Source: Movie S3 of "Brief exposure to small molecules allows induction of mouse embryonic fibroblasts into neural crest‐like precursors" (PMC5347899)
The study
The authors expose mouse embryonic fibroblasts (MEFs) briefly to small-molecule cocktails, step by step, and test whether and how this changes the identity of the cells, using reporter imaging, gene expression, staining and calcium imaging.

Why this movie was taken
It is the control, without small molecules, for comparison with a chemical-treated culture filmed separately. The MEFs come from transgenic mice carrying EGFP under the Nestin promoter/enhancer; Nestin is expressed in neural progenitor cells and neural crest stem cells, so green reports activity of this element. Cells were plated on gelatin-coated 24-well plates and filmed with an IncuCyte ZOOM. Single panel, green fluorescence only; field 1.70 x 1.27 mm, scale bar 300 µm. Images were captured every 30 min over a stated 70 h period; no clock is printed, and the file has 103 frames, fewer than that schedule would give, so the exact time per frame is unsure.

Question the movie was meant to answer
Without small molecules, what happens over time to the number, brightness and behaviour of EGFP-positive cells?

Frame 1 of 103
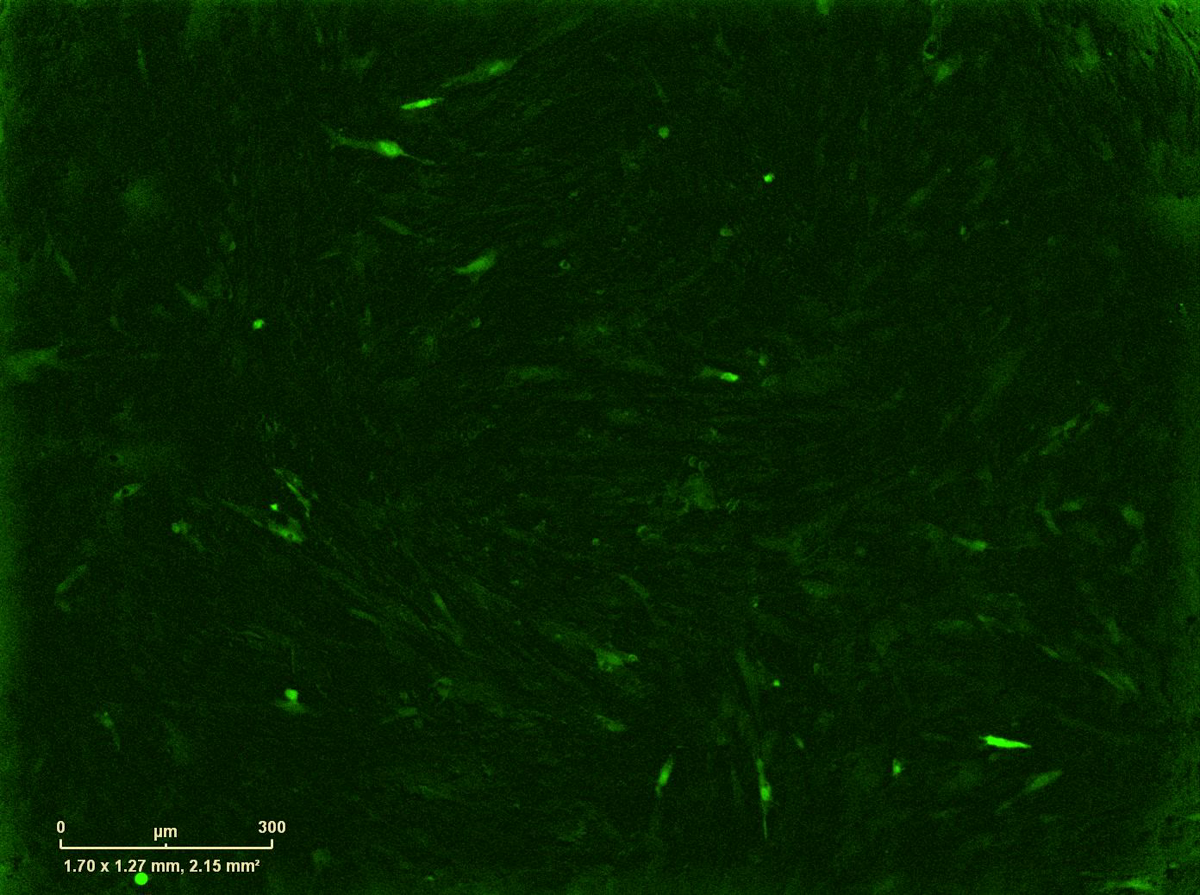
Mouse embryonic fibroblasts are a mixed mesenchymal population that grows as a flat sheet on gelatin, each cell stretched along its adhesions and lining up with its neighbours as crowding increases. In these cells EGFP reports activity of the Nestin promoter/enhancer, which fibroblasts normally keep low. Because EGFP is generally stable for about a day, brightness integrates recent activity and would lag behind shutdown. This control tests whether time in culture alone can switch the element on, or expand cells already using it.

At the start the element is quiet in most cells: the sheet appears near-confluent, its faint aligned streaks sweeping in curved streams, although that dim signal may be largely autofluorescence. A small minority, perhaps one or two dozen, stand out clearly. Several are spindle-shaped or bipolar with tapering processes, including one intensely bright cell in the close-up, while others nearby are broad and only weakly fluorescent. This graded expression suggests variable promoter activity, probably reflecting embryonic heterogeneity such as neural crest derivatives or perivascular cells, which express Nestin in other work. A bipolar shape is equally normal for fibroblasts, so it does not establish neural identity. The small, round bright bodies could be rounded, dividing or dying cells, or fluorescent debris; one frame cannot distinguish them.

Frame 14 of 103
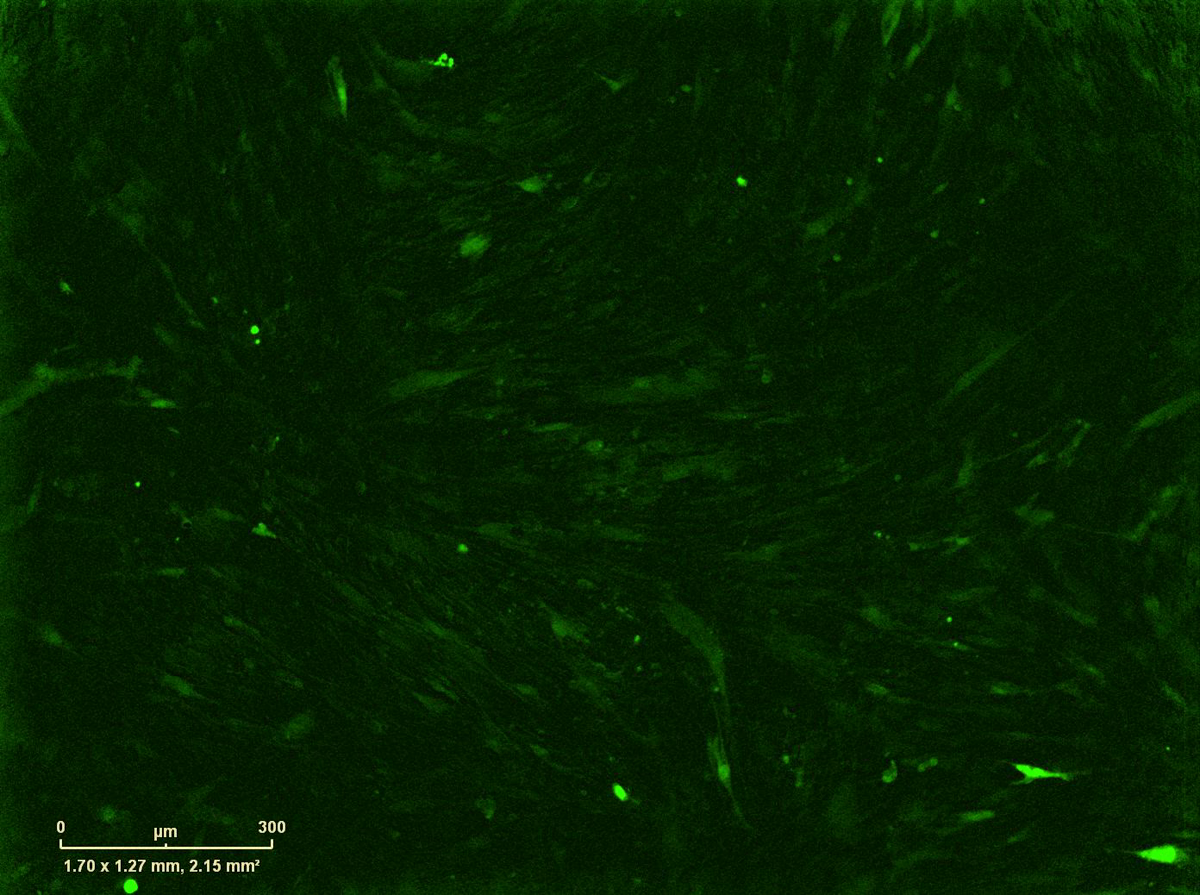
The Nestin-EGFP-positive minority is moving, dividing and dying, with no sign that the surrounding sheet is switching the element on. Mitosis is visible directly. In the upper sheet one broad, positive cell rounds into an intense sphere, becomes two touching spheres one frame later and then two flat daughters. The bright cell in the close-up becomes two equal touching spheres for one frame and then re-flattens in place, with about the same total EGFP before and after, so the brightness of rounded cells is concentration and not new expression. A dimmer mid-sheet cell passes through a dumbbell. Rounding lasts only one or two frames, as expected when mitosis takes well under an hour or so (about 30-50 min in two human lines, PMC3180452). The long bright spindle is also replaced within one frame by two shorter cells that move apart, probably daughters.

Over roughly 6 to 9 hours, the brightest cell crawls some 70 µm toward the field edge, alternating between a compact spindle, a trailing process and a branched shape, as migrating mesenchymal cells do. A second very bright cell enters from the edge, so this gain is immigration. Near the top, one bright spindle contracts, then becomes a cluster of small bright bodies, probably apoptosis. Positive cells therefore turn over by division, entry and death, without clear net expansion so far.

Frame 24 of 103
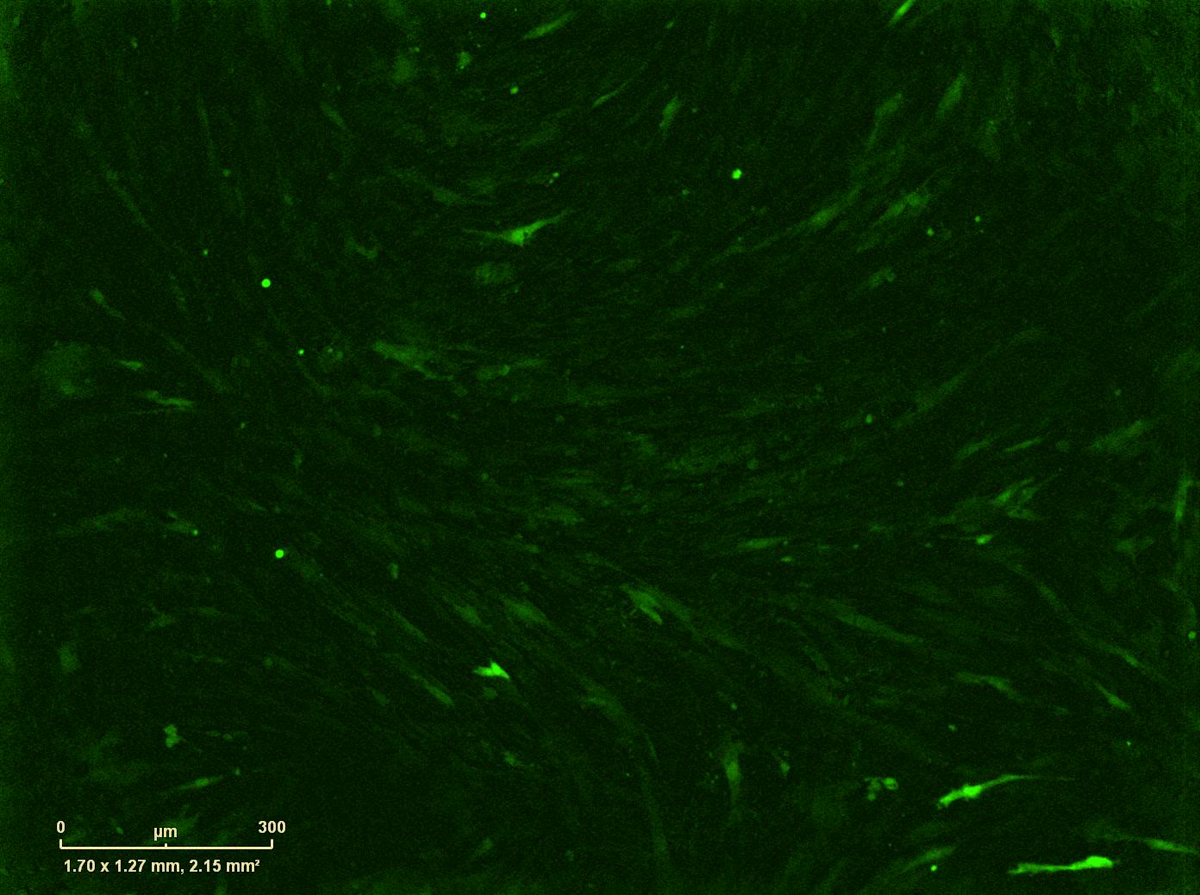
The Nestin-EGFP-positive minority is mostly redistributing by migration, without a clear spread of promoter activity through the sheet. The compact bright body low in the sheet proves to be a living cell: it re-extends into a spindle, then travels roughly 250 µm and ends with a forked front. That is about 35-50 µm per hour, fast for a fibroblast, perhaps guided along aligned neighbours or matrix. The two brightest cells near the corner also move inward, elongating as actin-driven protrusion and adhesion probably outpace rear retraction.

The bright cluster near the top scatters into particles and fades, strengthening the apoptosis reading. Several other bodies remain round without spreading, consistent with dead cells or debris. Dim cells keep cycling as well: at the end of this interval one weakly positive spindle is replaced by two touching, equal round bodies, the shape of late cytokinesis, so division is not limited to the bright minority.

In the upper sheet, the body that came out of the earlier mitosis still has a single outline. It spreads into a many-pointed shape and then draws into a taper. Its peak brightness varies while its total EGFP stays roughly constant, so this is a change of thickness and needs no new transcription. It could be two daughters still overlapping or one cell that failed to separate.

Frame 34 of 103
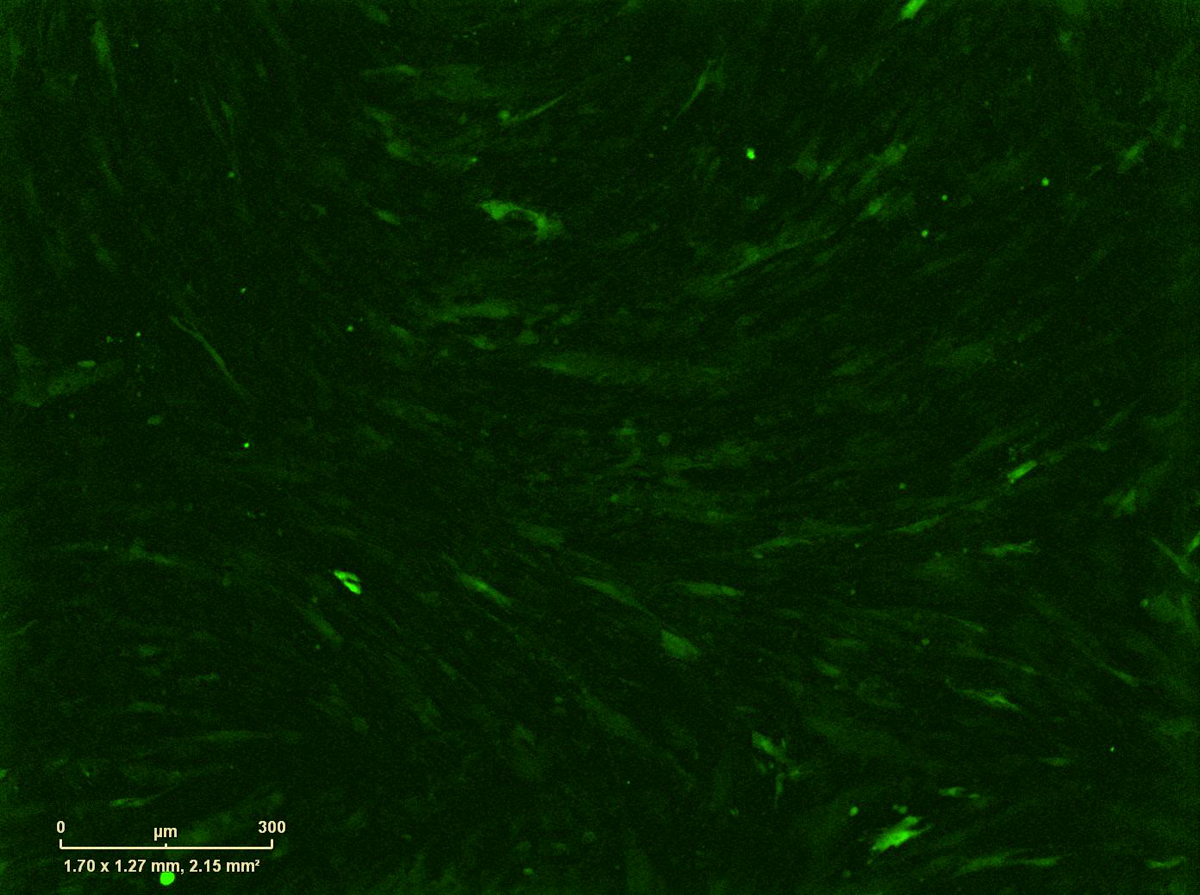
The Nestin-EGFP-positive minority keeps turning over by migration, division and loss, while the surrounding sheet stays faint. The fast spindle low in the sheet runs another 230 µm or so toward the opposite side in roughly 5 to 7 hours, along the local grain of its neighbours, which supports contact guidance. It stretches thin, then shortens into a compact body split by a dark slit. That could be a folded cell or a newly divided pair, so daughters must separate before I would call it division.

Complete divisions of weakly positive cells show what that looks like. The touching pair near the lower edge re-flattens within one frame into two parallel spindles. Near the side edge another cell becomes two equal round bodies, re-spreads as one overlapping patch, and about two hours later resolves into two cells that part. Daughters can thus hide inside a single outline for hours. The bright body in the upper sheet, which came from the earlier mitosis, now stretches into an arch with two bulky ends, as expected if two daughters are beginning to part.

Of the two bright cells near the corner, one crawls out of the field, so its loss says nothing about promoter shutdown. The other trades its long process for a broad, ragged spread. Two round bodies drift without spreading and then vanish, as loosely attached dead cells or debris would. Recruitment of the wider sheet is not evident.

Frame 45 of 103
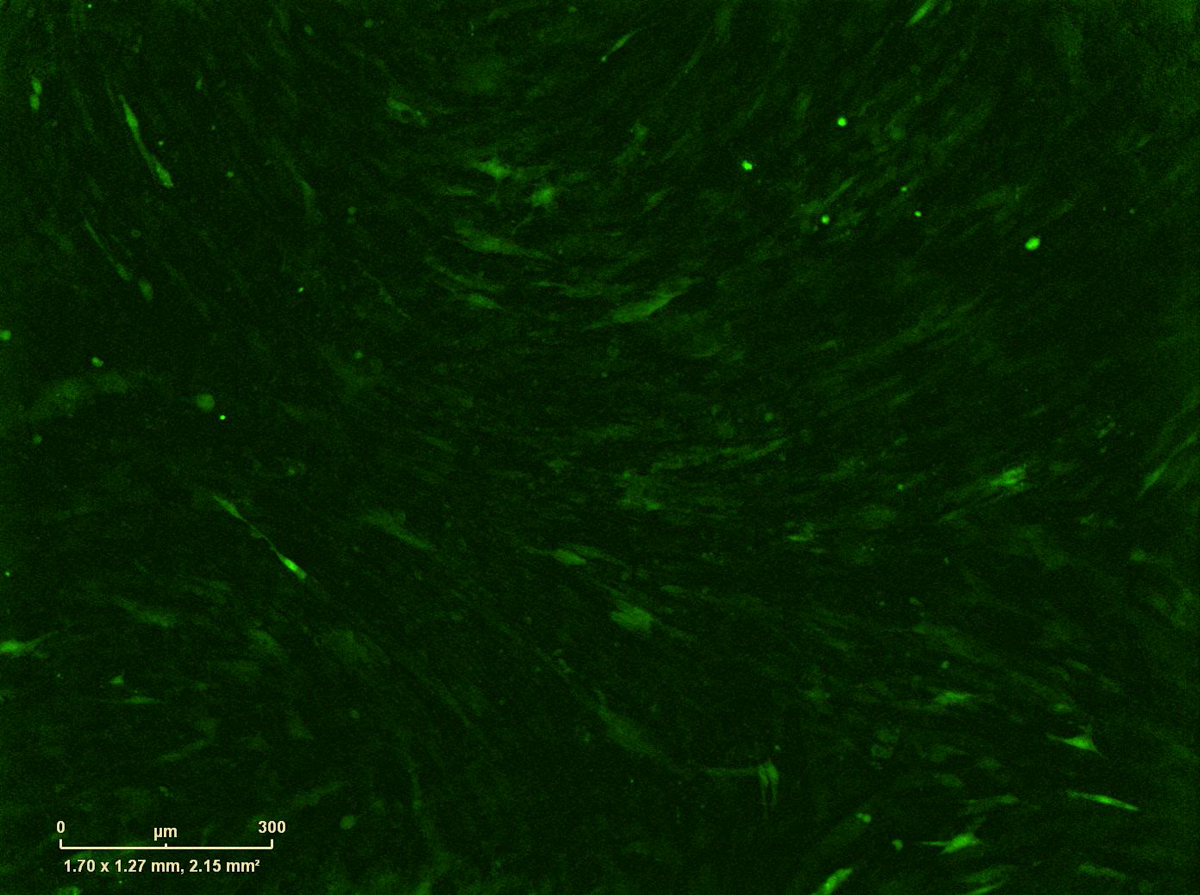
The Nestin-EGFP-positive minority is gaining cells by migration and by division. In the upper sheet a moderately positive cell becomes two equal touching spheres for one frame and then flattens again, a clear mitosis, and a second round cell nearby becomes bilobed at about the same time. The arch resolves into two branched cells joined at first by a thin strand. Because its parent body came from the paired spheres seen early in the movie, these two are probably sisters that stayed together for many hours, although late splitting of a binucleate cell would look the same.

The fast spindle closes its dark slit and crawls on as one cell, so the slit was probably a fold. After roughly 130 µm it stalls, then stretches into two unequal bodies joined by a thin strand, its brighter end pointing back the way it came. That fits a reversal with a stretched tail, or less likely a late division bridge.

The ragged cell near the corner elongates and resolves into two bright cells moving apart, either daughters or cells that had overlapped, since no rounding is seen. Other bright spindles crawl in from the edges.

One upper-sheet spindle becomes brighter as it elongates, but once it is distinct its total EGFP changes little, so compaction explains much of the gain. Several round bodies drift without spreading, consistent with detached dead cells. Most of the sheet stays faint.

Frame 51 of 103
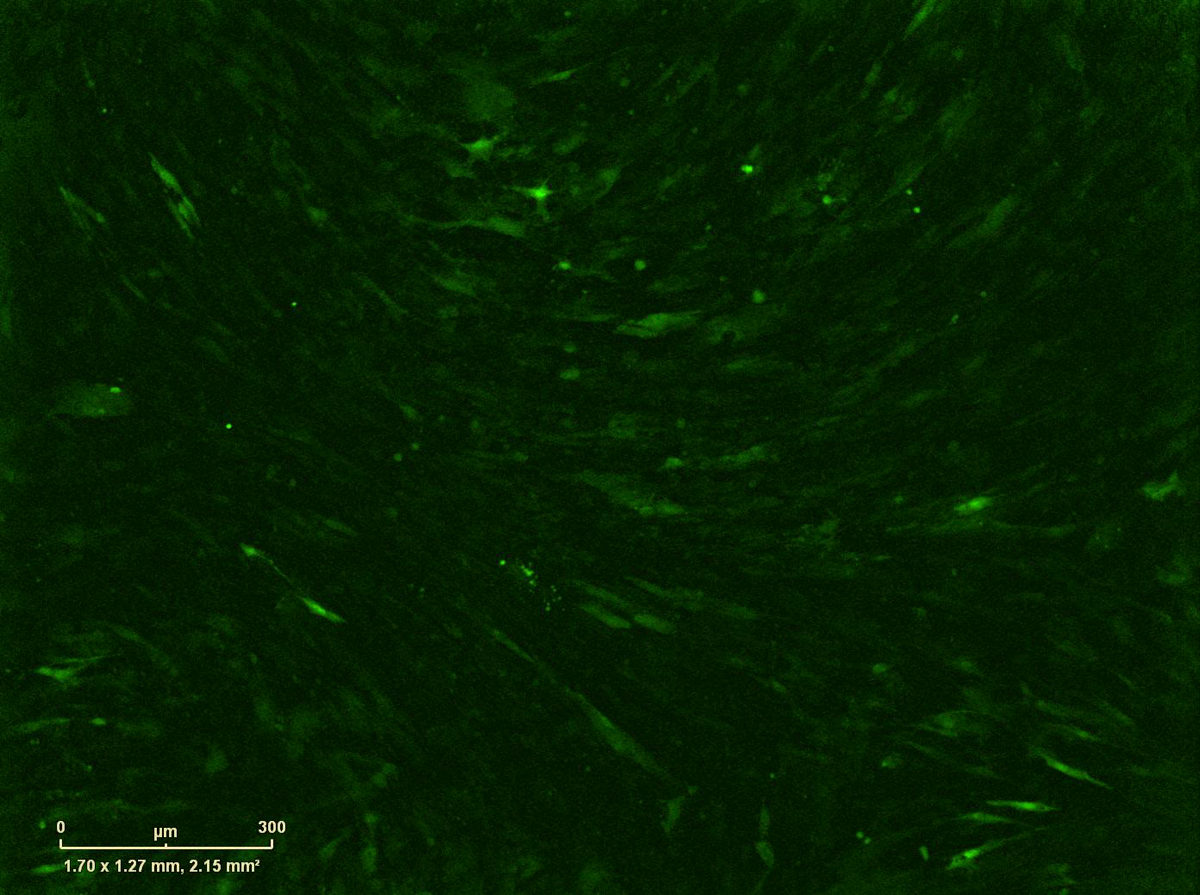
The Nestin-EGFP-positive minority keeps crawling and reshaping, and one dim cell now dies while another divides. The two-bodied fast cell advances about 65 µm over roughly 3-4 hours in the direction of its brighter end. Both bodies move together at nearly constant spacing, supporting a reversed cell dragging a stretched tail, since dividing daughters would more likely pull apart.

Near the middle of the sheet, a faint spindle contracts, then breaks into bright particles that spread within about two hours, probably apoptosis; this loss need not be specific to Nestin-positive cells. In the upper sheet a weakly positive cell contracts into two equal touching bodies for a single frame, most likely a mitosis.

Of the branched pair in the upper sheet, probably sisters, one draws its EGFP into a brighter, star-shaped body with short processes while barely moving. Its peak brightness rises by more than half while its total EGFP does not, so the cell has become more compact and thicker. Its shape and signal do not establish neural conversion.

A broad cell resolves into two parallel spindles, daughters or previously overlapping neighbours. Positive cells near the corner elongate along a shared axis, consistent with contact guidance.

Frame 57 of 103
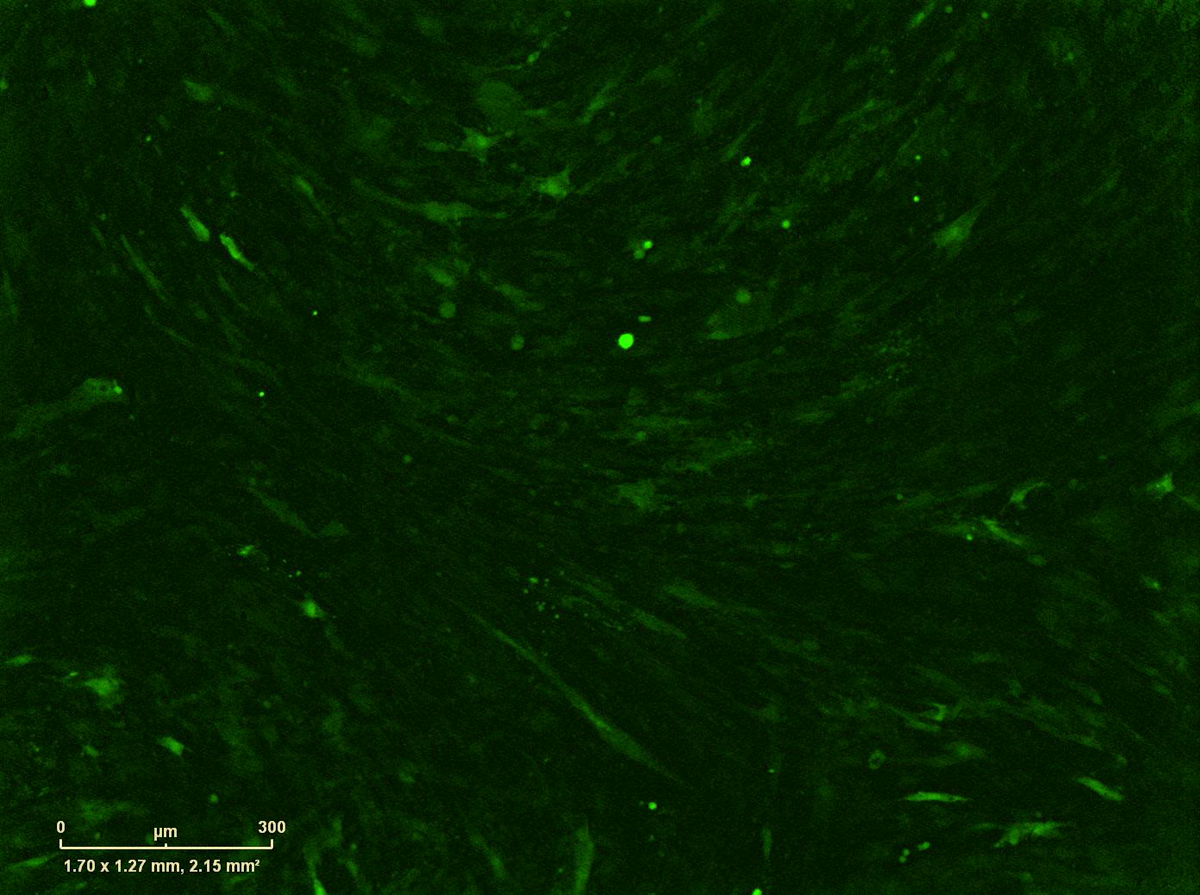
The culture keeps losing cells to contraction and fragmentation, and the Nestin-EGFP-positive minority still is not recruiting the sheet. A moderately bright, flat spindle in the upper sheet is replaced within one frame by an intensely bright sphere, probably the same cell rounding up and concentrating its EGFP, so no promoter burst is needed. It stays round for roughly 3 hours without producing daughters, longer than a usual fibroblast mitosis, favouring death or detachment, although mitotic arrest remains possible. To one side of it, a dim cell contracts and then breaks into particles, so death is not confined to the positive cells.

The star-shaped cell broadens and dims again, supporting the compaction explanation. The fast cell stalls, and its connecting strand breaks into beads, leaving the rear body behind. A torn tail is likely, but a severed division bridge regains plausibility. Elsewhere, two touching bright spindles crawl in the same direction and separate by about 65 µm.

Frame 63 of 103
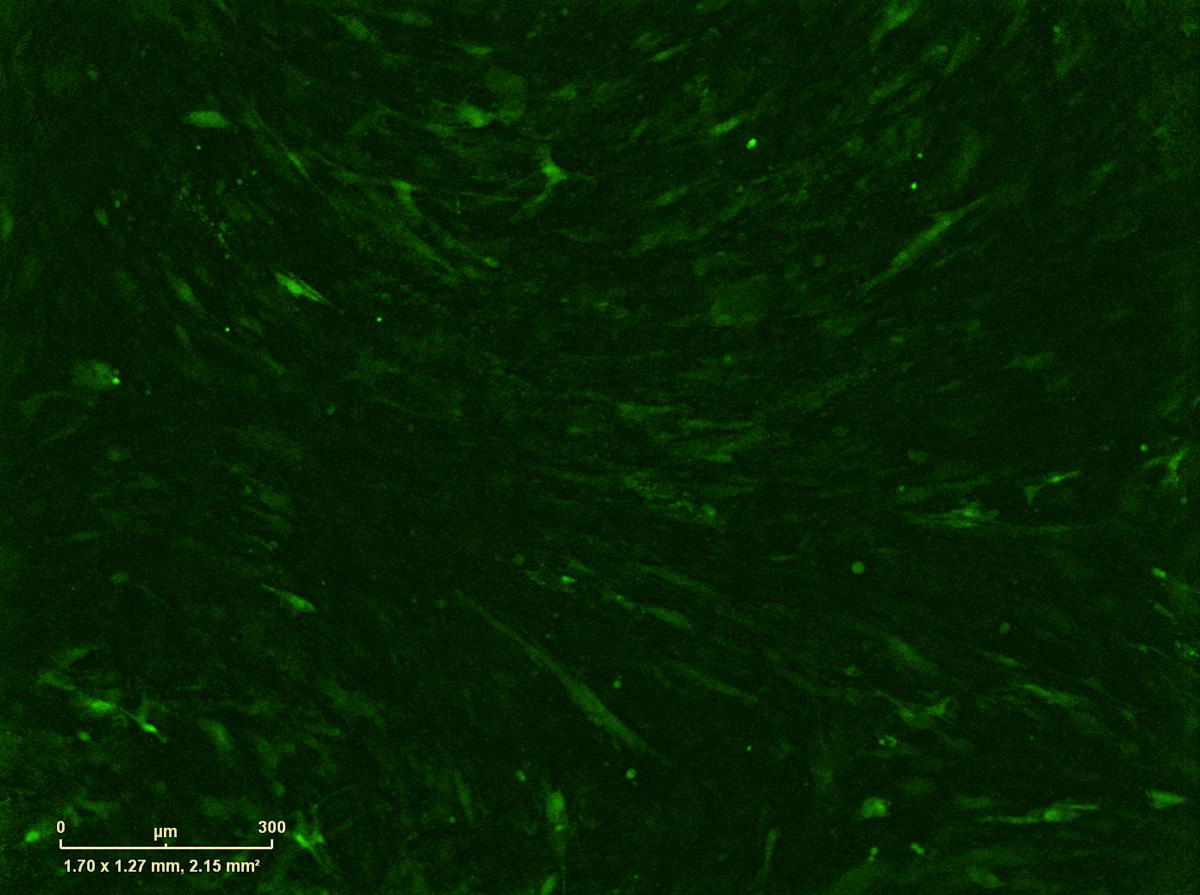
The Nestin-EGFP-positive minority loses two more bright cells, while those that remain keep crawling and remodelling and most of the sheet stays faint. The bright sphere persists for about another 1.5-2 hours, then vanishes between consecutive frames, leaving neither daughters nor a respread cell. Detachment or membrane rupture with EGFP leakage fits best; mitotic arrest now looks less likely, although it could have preceded death.

Of the two bright spindles that had just separated, the rear one breaks into a beaded trail and then scattered particles, probably apoptosis. Its partner survives, briefly spreading into a branched form, then re-elongating after roughly 100 µm of travel in 3-4 hours. The fast cell also outlives its broken strand: the small rear body crumbles into particles while the front body stays intact, dims as it spreads and turns slowly back. A torn-off tail explains this well, although death of one daughter cannot be ruled out.

The star-shaped cell regains a compact body with longer processes, and another broad cell stretches into a spindle roughly 200 µm long. Such reversible shape changes fit adhesion and cytoskeletal remodelling, without requiring a neural fate. High reporter signal clearly does not protect cells from death.

